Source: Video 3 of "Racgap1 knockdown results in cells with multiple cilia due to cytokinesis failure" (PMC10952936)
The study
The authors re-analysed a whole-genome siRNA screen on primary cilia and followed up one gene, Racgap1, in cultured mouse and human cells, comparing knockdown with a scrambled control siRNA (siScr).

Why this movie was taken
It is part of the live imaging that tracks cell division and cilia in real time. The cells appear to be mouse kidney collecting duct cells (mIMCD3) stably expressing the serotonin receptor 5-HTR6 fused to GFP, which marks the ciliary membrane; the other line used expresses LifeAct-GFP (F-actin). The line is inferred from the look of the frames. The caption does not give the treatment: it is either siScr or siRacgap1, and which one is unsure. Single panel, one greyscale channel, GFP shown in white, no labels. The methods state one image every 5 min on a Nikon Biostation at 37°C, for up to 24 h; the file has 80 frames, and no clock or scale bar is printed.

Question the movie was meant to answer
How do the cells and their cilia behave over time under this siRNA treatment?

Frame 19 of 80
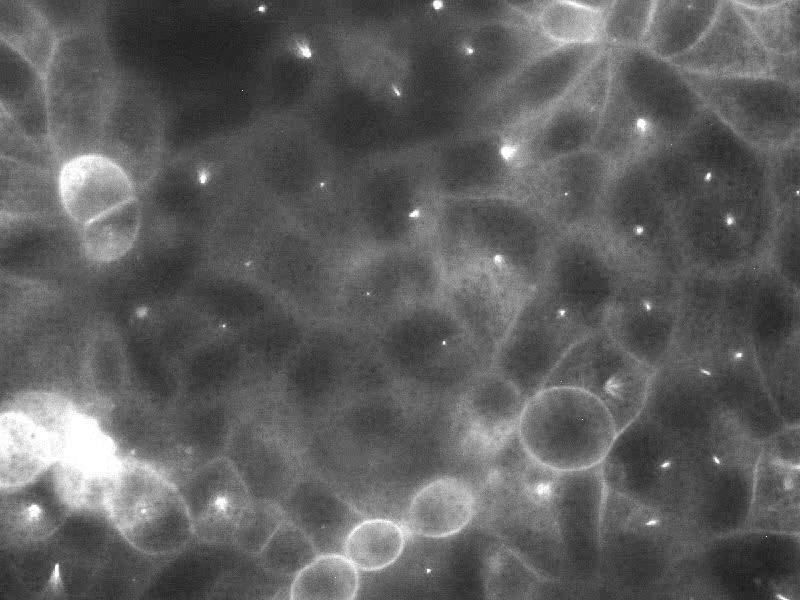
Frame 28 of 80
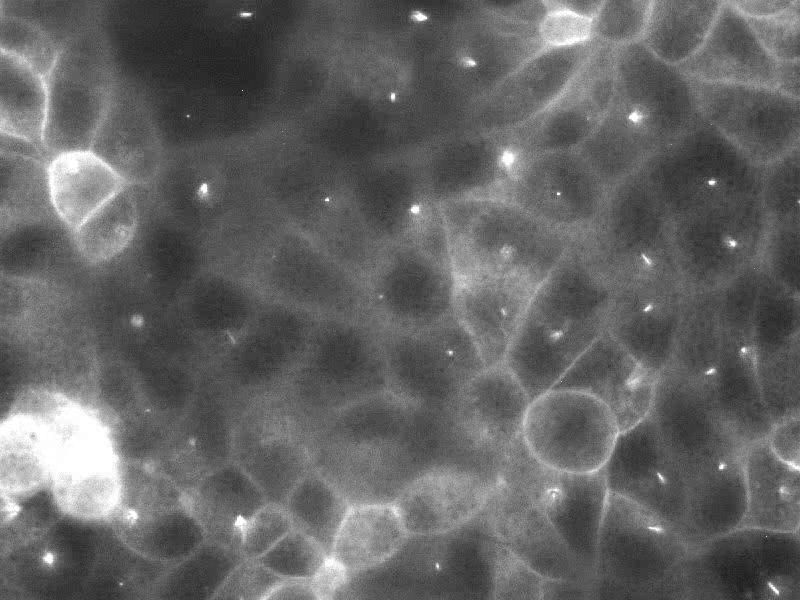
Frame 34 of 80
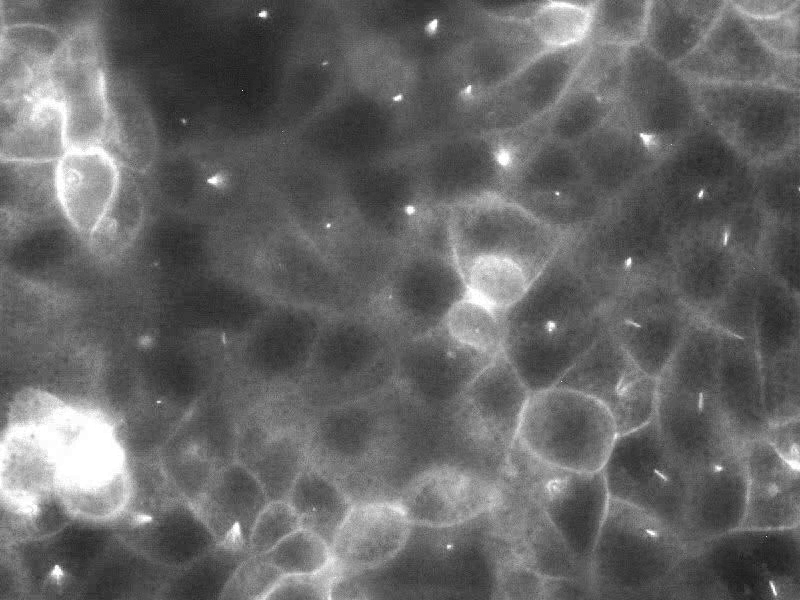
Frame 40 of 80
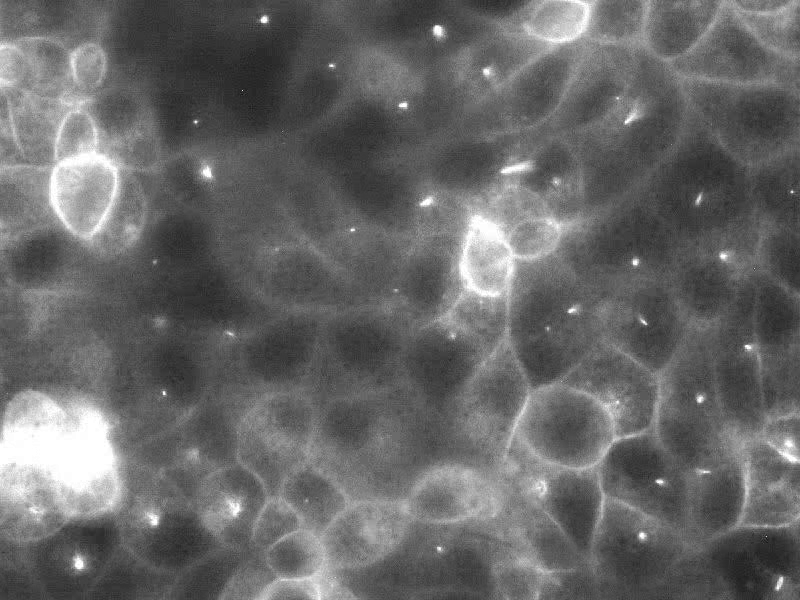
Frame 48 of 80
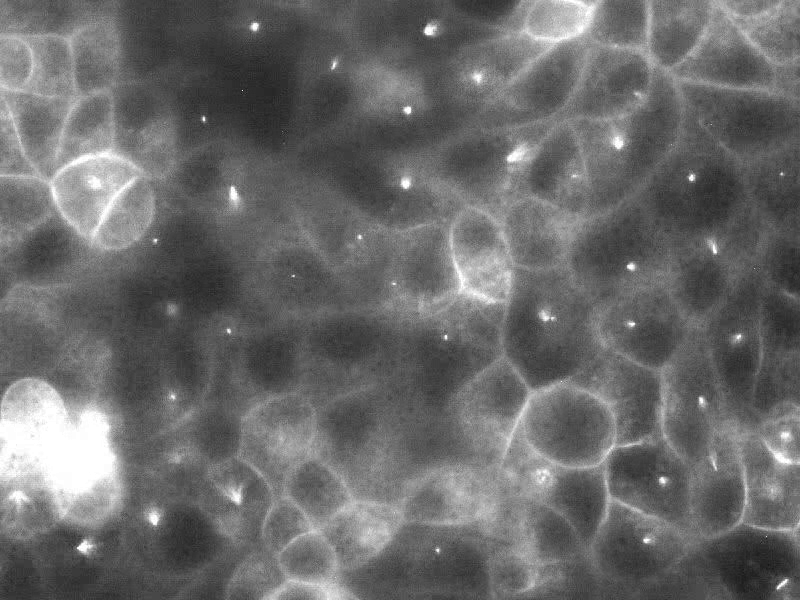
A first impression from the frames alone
Sister cells repeatedly leave mitosis with unequal receptor brightness and speed. Seen: in several independent divisions one daughter stays bright and sharply outlined while its sister dims and re-spreads sooner. The near-side pair becomes one bright polygon and one long dim cell (frames 23-32), the triangular cell leaves one bright and one faint daughter (40-55), and the last far-left pair is a compact bright cell beside a dim triangle (73-80). The first central pair (34) also looks unequal. Known: sister cells inherit centrioles of different age and can reciliate at different times, and in some stem cells old ciliary membrane is inherited unequally. Inference: 5-HTR6-rich membrane, or the rate of mitotic exit, may be partitioned asymmetrically. A tilted division that leaves one daughter higher in the widefield focus would look the same.

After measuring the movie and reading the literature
Unequally bright sister cells, cause not settled
In control kidney cells tagged with a glowing ciliary receptor, the two cells made by a division look unequally bright in all four divisions measured, but the movie cannot tell whether one cell received more receptor or simply differs in size, height or overlap.

What cannot be tested comes first. Whether one sister inherits more receptor needs 3D volume measurements and a neutral membrane dye, and centriole age needs a marker. This movie has one widefield plane and one label, so the cause stays open.

What is seen: sisters differ in brightness at some frame in 4 of 4 scored divisions of this movie, and in the single pairs scored in Video 4 and in Video 1. Only the visible signal is measured, with hand outlines.

The time courses are mixed. At first separation, area-integrated signal is equal in 1 of 4 (near-side, 0.95) and unequal in 3 of 4 (1.53, 3.69 and 1.90; jitter ranges exclude 1). The near-side gap then opens to about 1.65 at frames 28-32 and by outlines closes at frame 36 (0.97), but fixed discs show a gap again at frame 44. The far-left pair begins with similar mean brightness (1.07) but unequal area, widens to 2.0, and is 1.48 at frame 80. The second central pair is unequal from cleavage and falls to about 1.4, with a wide range. The first central pair was still widening when scoring stopped.

The speed claim is not a rule: in the near-side pair the brighter sister flattens first with like areas, and the far-left bright sister is the larger at frame 78. Video 4's dim sister does spread faster.

Geometry is the favoured cause, at about 55%. The undivided near-side mother nearly doubles its mean signal and gains 36% integrated signal on rounding alone. The second central pair divides over an earlier bright daughter, and both central pairs lie among overlapping cells. MDCK cells are known to change height to divide and return. Unequal volume is the nearest rival: visible areas differ nearly twofold in two pairs. Unequal receptor inheritance keeps about 12%, because 3 of 4 pairs count in its favour at separation even though each is confounded by overlap or size.

The paper prints the strongest case in Figure 6b's siScr row, bright beside faint at 240 min, without comment; the text passages and supplement texts read say nothing on it. Sister asynchrony in ciliation and unequal apical inheritance are known but are different measurements.

Judgement: a real appearance, most likely of shape and overlap, not shown to be inheritance. Several visible divisions were left unscored.

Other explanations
1. Unequal volume at cleavage, with little change in concentration, about 20%. For: visible areas unequal at separation in second central (3031/1691 px) and far-left (3483/1969, mean ratio only 1.07). Against: near-side areas favour the other sister (2621/3115); projected area is not volume.
2. Unequal inheritance of receptor-rich membrane, about 12%. For: 3 of 4 pairs unequal at separation, second central most. Against: near-side equal, Video 4 nearly so; second central divides over the first pair's bright daughter; the LifeAct pair is also unequal.
3. Unequal rate of mitotic exit, perhaps from centriole age, about 10%. For: Video 4's dim sister spreads faster; gaps that grow after separation. Against: near-side bright sister flattens first. No centriole marker; reciliation not scored.
4. Bleaching, drift or display steps, about 3%: sisters share every frame; drift at most 0.4 px.

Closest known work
Nearest, PMC4696517, opened: MDCK kidney cells round, change height and escape confinement to divide; both daughters return. Same: height change at division in a kidney sheet. Differs: no receptor brightness or sister difference in the passages read.
PMC3491994, opened: 92% of 24 neuroepithelial divisions gave sisters forming cilia at different times, with Sstr3-GFP. Differs: scores cilium appearance, not whole-cell membrane signal.
PMC3866089, opened: over 75% of HepG2 divisions give the apical domain to one daughter; Par1b induces this in MDCK. Differs: a discrete apical lumen.
PMC3312602: tried, not available; known through PMC3491994. PMC6699714: abstract only.
Left as new: only a description of unequal 5-HTR6-GFP brightness in 4 control divisions, cause unknown.

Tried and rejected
Field-wide artefacts cannot separate sisters within a frame. Fixed discs, meant to check the outlines, agree to frame 36 but re-open at 44, so they do not prove lasting closure. Ratios for pairs near background (second central, frames 45-55; Video 4, frame 18) are unstable and not used as fold changes. Reciliation order was not scored: puncta of neighbouring cells could not be assigned to sisters. My first draft generalised from the near-side pair ('small at separation and faded later'); the counts do not allow that, so it was withdrawn.

